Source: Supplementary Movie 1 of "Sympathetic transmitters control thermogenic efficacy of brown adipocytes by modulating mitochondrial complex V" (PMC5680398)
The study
The authors culture primary brown adipocytes from the interscapular brown fat of 3- to 4-week-old male C57BL/6J mice, and use live imaging to study how sympathetic transmitters, such as norepinephrine (NE), affect heat production in single cells.

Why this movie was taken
It is part of the basic description of thermal responses to 0.1 µM NE alone. Cells were co-stained with two dyes: RhB-ME (thermosensitive) and Rh800 (a mitochondrial dye described as insensitive to heat). Left: the pixel-by-pixel ratio of Rh800 to RhB-ME in pseudocolor, with background masked black; the colour bar runs from Low (blue) to High (red to white), and a rise in the ratio is read as a thermogenic (warming) response. Right: greyscale view of the same field, apparently differential interference contrast. Confocal, 40× objective. The printed clock runs from -5.0 to 45.0 min, about 1 min per movie frame; NE is added at about 0 min and a yellow 'NE' label marks treatment. Scale bar 20 µm.

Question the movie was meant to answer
Does the thermal signal of individual brown adipocytes change after NE is added, and if so when, in which direction and in which cells?

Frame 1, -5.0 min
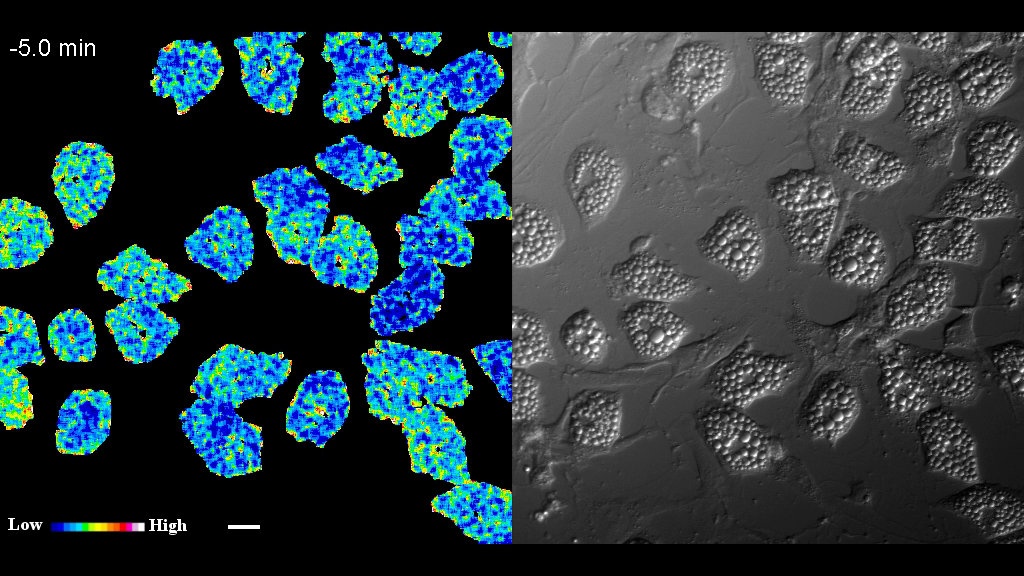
These are primary brown adipocytes, each packed with many small lipid droplets that stand out in the transmitted-light view. Thin, droplet-poor cells spread between them, probably stromal cells or preadipocytes, and they are masked out of the ratio. In brown fat, NE released by sympathetic nerves acts mainly through β-adrenergic receptors: cAMP and PKA drive lipolysis, and the freed fatty acids both fuel the mitochondria and activate UCP1. Protons then leak back across the inner membrane without making ATP, and the energy of respiration is released as heat. RhB-ME dims with warming while Rh800 should not, so a rising Rh800/RhB-ME ratio is read as heat production. Mitochondrial depolarisation could also shift the ratio if it makes the two dyes redistribute unequally. The experiment asks which cells respond to 0.1 µM NE, and when.

Five minutes before NE, the adipocytes look unstimulated, with ratios mostly in the low to lower-middle range and full droplet stores. Baselines already differ: several cells at the left edge sit higher, while one right of centre is among the lowest. This may reflect basal activity or dye loading, so each cell is best compared with itself. The high pixels along cell margins are probably ratio noise where dye signal is weak, rather than hot spots.

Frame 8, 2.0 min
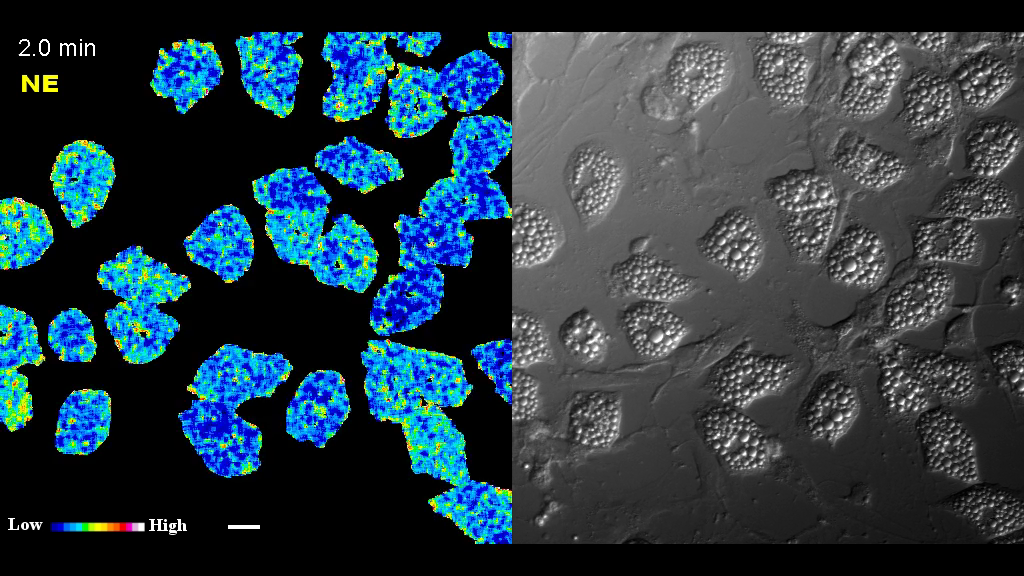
The adipocytes have not mounted a warming-type response by 2 min of NE; if anything, the ratio has moved slightly the other way. From 1 min nearly all cells sit a little below their own pre-NE level, by about a quarter of one colour-bar step on average. The cell touching the stacked central pair and one in the right-of-centre chain dip by about half a step, beyond their earlier flicker. A shift this small, shared and simultaneous could come from adding solution, so it is not yet a response to NE. In the separate dye channels of this recording both dyes are about 5% brighter by now, which would fit slightly more negative mitochondria taking up more of each dye, but without a vehicle control the addition itself could do this too. The baseline ranking is kept: left-edge cells remain the higher ones and the lowest right-of-centre cell remains among the lowest.

The missing rise does not mean the cells are unresponsive. In the known pathway cAMP and PKA must still activate lipolysis, and fatty acids must reach UCP1, before respiration climbs. These steps are probably under way but invisible here. Droplet stores look unchanged, though early lipolysis could release enough fatty acid without visibly shrinking them.

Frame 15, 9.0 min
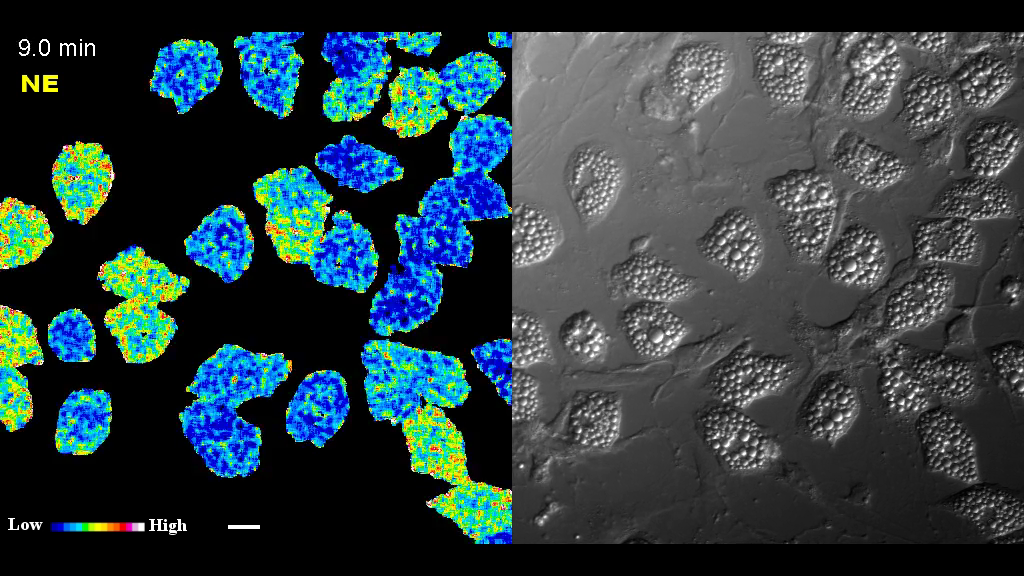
The adipocytes have now split in two directions under the same 0.1 µM NE. One group has switched on a warming-type response: the ratio begins to climb at about 4–5 min in the outermost lower-right cell, followed within 1–2 min by its lower-right neighbour, a left-edge cell and two at the upper right. By 7–8 min the upper-left cell, another left-edge cell, the pair beside them and the stacked central pair have joined, and most are still rising at 9 min. This gradual rise after a delay fits lipolysis supplying fatty acids to UCP1. A second group falls instead: the small round cell, the cell touching the stacked pair's flank, the small cell above that pair and one in the right-of-centre chain are each nearly one colour-bar step below their starting level.

The separate dye channels of this recording show the same split. Both RhB-ME and Rh800 are dropping in early responders, while both have risen by 25–45% in the falling cells. Rh800 does not report heat, so responders are probably also losing dye as their mitochondria depolarise, and the others may be hyperpolarising. Both behaviours occur in β3-stimulated brown adipocytes (PMC9449420). Starting level predicts response only loosely: the lowest left-edge cell began highest of all and has not moved, while the upper stacked cell began low and responded. Low cells touch high ones, which argues for cell-by-cell control rather than a spreading signal. Droplets show no clear shrinkage.

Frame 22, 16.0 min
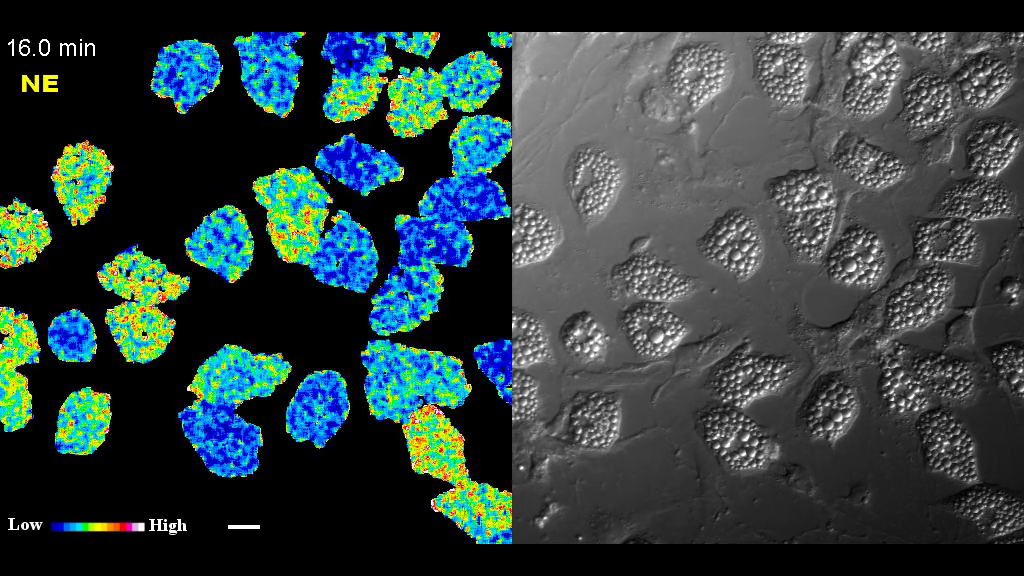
The response to NE is now spreading by late recruitment of individual adipocytes, while the first responders approach a plateau. The lower of two touching top-edge cells climbs from about 9–10 min, the lower-left cell from 11–12 min and the upper cell of the lower-central pair from about 13 min. Smaller rises of about one colour-bar step appear in the top and bottom cells of the right-of-centre chain from 11–14 min, and a shallow one begins in the cell left of the stacked pair. The lowest left-edge cell, flat near its high starting level until 15 min, is just beginning to rise. The lower-central responder's touching partner stays low, as do the small round cell and the two middle cells of the right-of-centre chain. All share the same NE, so the lag probably reflects how quickly each cell's cAMP–lipolysis–UCP1 pathway reaches an effective level. Late recruits started anywhere from very low to the highest in the field, so starting level does not set onset.

In several early responders the ratio mask becomes ragged and pitted although their outlines in transmitted light do not shrink. The separate dye channels explain this: compared with before NE, RhB-ME is down by about 40–50% and Rh800 by about 25–45% in most of them. Warming would dim only RhB-ME, so dye is probably leaving depolarised mitochondria, as expected when UCP1 opens a proton leak, and the ratio carries only the remaining difference between the dyes. Droplet stores still look unchanged.

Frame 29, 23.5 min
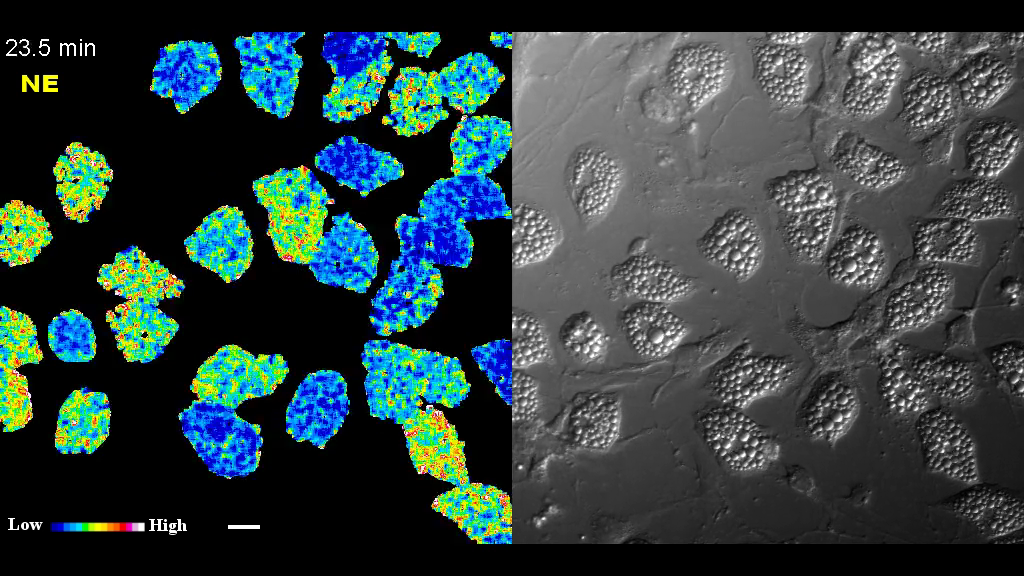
The early responders are now holding a sustained NE response, while slower adipocytes are still catching up. Between 16 and 23.5 min the upper-left, upper left-edge, stacked central and lower-right cells stay high, with drifts close to their flicker. The lowest left-edge cell is the clearest new recruit: it jumps by more than one colour-bar step within about two minutes of 16 min and stays up. The upper cell of the lower-central pair keeps rising to nearly two steps above its start, and the cell left of the stacked pair climbs slowly to about one step. Because a cell this small loses heat to the medium very quickly, a plateau read as warming requires heat production to continue, probably with fatty acid supply matched to UCP1-driven respiration.

The two end cells of the right-of-centre chain hold a modest rise of about one step. Its two middle cells, the small round cell and the lower-central responder's partner remain below their starting levels after more than 20 min. Fewer receptors or less UCP1 could explain this; high- and low-UCP1 brown adipocytes have been described in mice (PMC7723269).

In the separate dye channels, responders keep losing both RhB-ME and Rh800 even where the ratio is flat, so a steady ratio does not mean steady mitochondria. Lasting depolarisation therefore accompanies the plateau and could contribute to it. The mask stays pitted in the upper-left responder. Droplets show no visible depletion.

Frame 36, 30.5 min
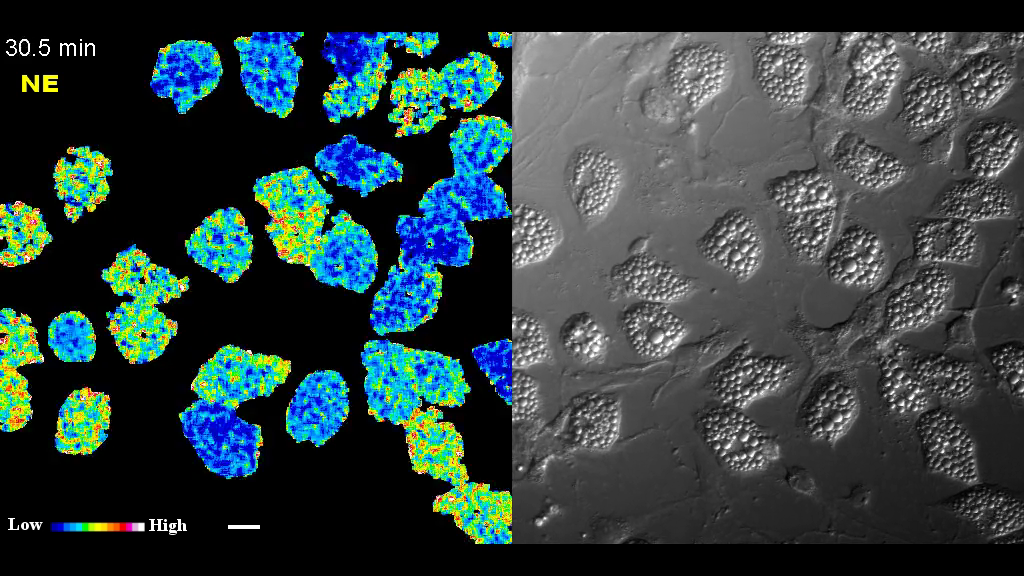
The responding adipocytes still hold most of their NE response, but a few early ones have begun to ease, and one very late cell is switching on. The upper-left cell, the upper cell of the left pair and the inner lower-right cell are each 0.3–0.5 colour-bar step lower than at 23.5 min, while the stacked central pair, the lower-left cell and most left-edge cells hold. The upper cell of the lower-central pair has stopped climbing.

The solitary cell to the right of that pair, below its starting level until about 27.5 min, turns upward at 28.5 min and is back to that level by 29.5–30.5 min. In the separate dye channels it had gained about 40% of both dyes, then starts losing both from about 27 min. That is the same turn the early responders made within the first minutes, so this looks like true recruitment more than 25 min late; its cAMP–lipolysis–UCP1 pathway may build up slowly. The small round cell also drifts upward, but only back toward its pre-NE level, and its dyes stay about 50–60% above their start, so it is recovering from its earlier dip rather than responding. The lower cell of the lower-central pair and the two middle right-of-centre cells remain low.

Mask loss deepens mainly in responders, notably one upper-right cell and the upper-left cell, although their bodies stay intact in transmitted light. Their weak dye signal makes the ratio there less secure. Droplets show no clear depletion.

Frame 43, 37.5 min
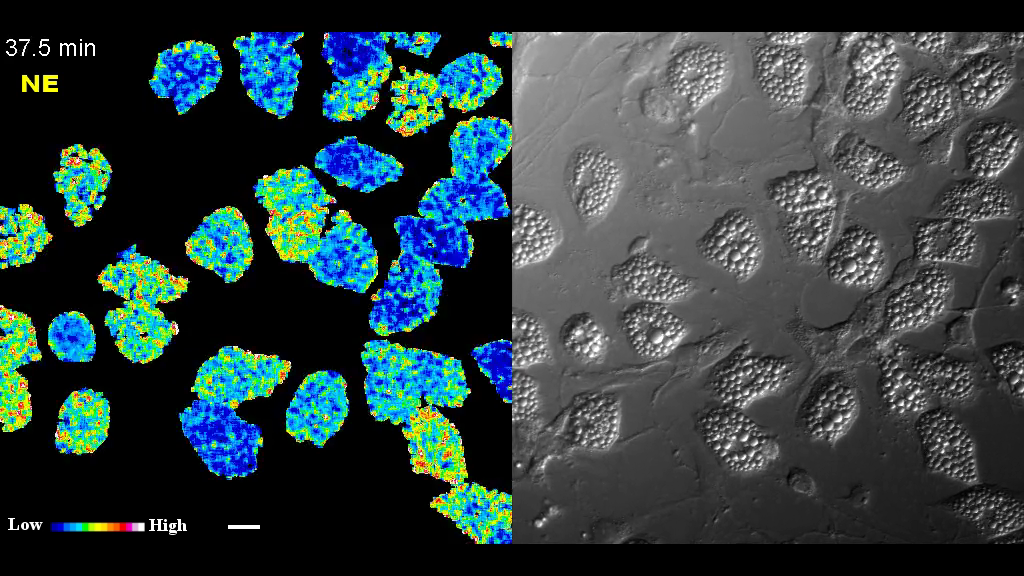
The NE response is now fading slowly in many of the early adipocytes, while the slow solitary cell is still joining. Since 30.5 min the upper-left cell and both cells of the left pair have each lost about half a colour-bar step, and smaller falls of roughly 0.3–0.5 step occur in the lower-right cells, the lower stacked cell, the lowest left-edge cell, a cell beside the upper-right responder and both modest responders in the right-of-centre chain. All remain above their own starting level, and the lower-left cell barely changes, so this is a partial, cell-by-cell decline rather than a collective return to baseline. Receptor desensitisation, cAMP breakdown or a falling fatty acid supply could each cause it. Non-responders do not share one downward drift, which argues against a common imaging change.

The solitary cell right of the lower-central pair climbs by a whole step between 30.5 and 37.5 min, mostly by 33.5 min, and now sits about 0.9 step above its start, so its late rise is real recruitment. The small round cell holds just below its starting level. The lower cell of the lower-central pair, the two middle right-of-centre cells and the cell on the stacked pair's flank also stay low.

In the separate dye channels the faded upper-left cell and left pair show RhB-ME creeping back up, while Rh800 changes little, so the fall in ratio there is more than continued loss of both dyes. Mask loss fluctuates without clearly deepening, and droplets appear unchanged.

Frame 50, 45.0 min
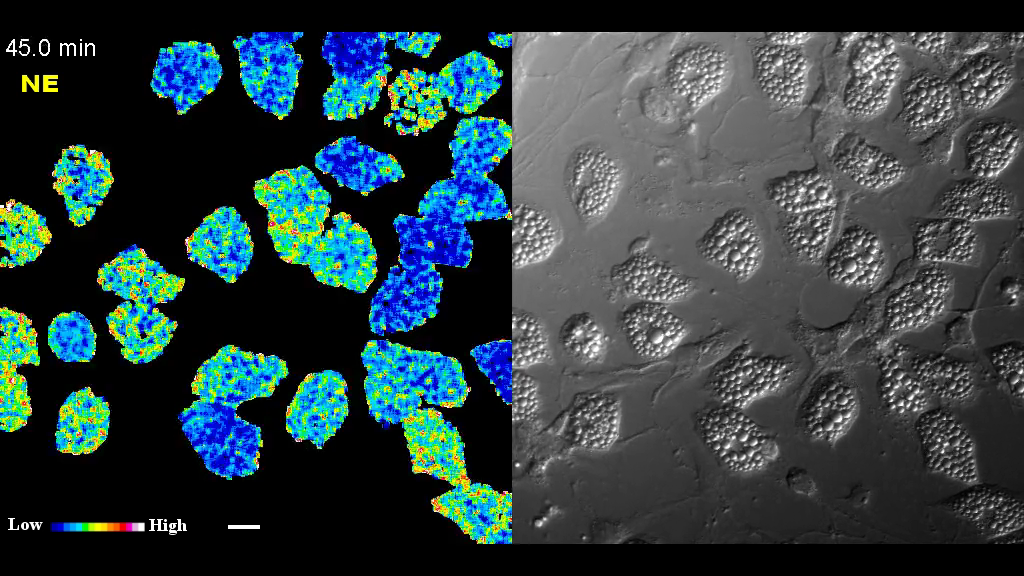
Individual adipocytes are diverging at 45 min: most early responses keep easing, while one cell switches on for the first time. The adipocyte touching the lower right flank of the stacked central pair had stayed 0.5–0.9 colour-bar step below its own pre-NE level for most of the recording. From 42.5 min it climbs steeply, and in the final frame it stands about 0.6 step above that level. In the separate dye channels it had gained 80–90% of both dyes and then loses them from about 41–42 min, RhB-ME faster than Rh800, as earlier responders did. It is therefore a very late recruit rather than a simple return to baseline, although the recording ends before a plateau. The solitary late recruit also creeps higher.

Meanwhile the lower stacked cell slides to about half its peak rise, and the upper-left responder keeps only about 0.6 step. The lower of the touching top-edge cells and the bottom cell of the right-of-centre chain are nearly back to their starting levels. Receptor desensitisation, cAMP breakdown or falling fatty acid supply could explain this. The upper-left value is less secure because its mask is pitted.

The lower-left, upper left-edge and lower-right responders stay clearly raised. The lower cell of the lower-central pair, the small round cell and the two middle right-of-centre cells remain low. Onset, strength and persistence are therefore set cell by cell. Intact outlines and unchanged droplets argue against gross damage, but heat and depolarisation remain unseparated.

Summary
Brown adipocytes detect NE mainly through β-adrenergic receptors; in cultured brown adipocytes a β3 antagonist blocks NE-induced warming (PMC5635136). In the known pathway, cAMP and PKA drive lipolysis, and the freed fatty acids fuel mitochondria and activate UCP1, so respiration releases heat. None of these steps is imaged directly; the readout is the Rh800/RhB-ME ratio. By 2 min nearly all cells had dipped very slightly. The cells then split. The ratio began rising at about 5 min in a lower-right cell and by 6–8 min in its neighbour, upper-right, upper left-edge, upper-left, paired left and stacked central cells. A top-edge cell followed at 9–10 min, the lower-left cell at 11–12, the upper cell of the lower-central pair at 13, the lowest left-edge cell at 16, a solitary cell at 28.5 and a cell on the stacked pair's flank at 42.5 min. Two right-of-centre cells rose only modestly. About 21 of 32 measurable cells showed a sustained rise and one more was rising at the end; the other ten stayed near or fell below their start. Most early responders plateaued from about 15 min, then faded slowly from about 25–35 min, some nearly to baseline. Lipid droplets showed no clear depletion.

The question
The signal does change after NE: upward in about two-thirds of the adipocytes, after delays from about 5 to over 40 min, and downward in several others. The 9.0 min frame shows early responders beside cells that have fallen, 23.5 min shows later recruits and plateaus, and 45.0 min shows persistence, decline and one cell just switching on. The movie answers when, where and in which direction. It only partly shows heat production. In the separate dye channels of this same recording, both dyes fall in every sustained responder, RhB-ME to about 0.4–0.8 of its start in most by 30 min, and both rise in every non-responder. Because Rh800 is not heat-sensitive, this shared change is best explained by altered dye uptake, probably depolarisation in one group and hyperpolarisation in the other; the ratio is the smaller remaining difference between the dyes. Depolarisation is expected when UCP1 is active, but it also means unequal dye redistribution could contribute. There is no vehicle or UCP1-deficient control.

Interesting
First, touching adipocytes respond differently: the upper cell of the lower-central pair rises while its partner stays low, and the lower of two touching top-edge cells rises while the upper one falls. I am confident of the difference. It could reflect receptor or UCP1 levels (high- and low-UCP1 brown adipocytes exist in mice, PMC7723269), which a cAMP sensor followed by UCP1 and β3-receptor staining of the same cells could test. It also bears on the heat reading, since contacting cells should share warmth; an independent thermosensor would help.

Second, the ratio mask becomes pitted mainly in responders, although their bodies stay intact. I am confident of this and fairly confident of its cause: both dyes are lost there, so warming of RhB-ME alone cannot explain it. An uncoupler at controlled temperature would show how far dye loss alone moves the ratio.

Third, most non-responders end below their own -5.0 min ratio, by about 0.3–1.4 colour-bar steps, while gaining both dyes. I am confident of the dye gain and less sure that the small ratio fall is cooling, since the whole-cell ratio of the two channels hardly falls. Bleaching would not brighten both dyes. Two opposite membrane-potential groups have been reported in brown adipocytes given a β3 agonist, attributed to reversed-mode proton pumping by ATP synthase in the hyperpolarising cells (PMC9449420); oligomycin with a membrane-potential probe, and vehicle-treated cells, would test this.

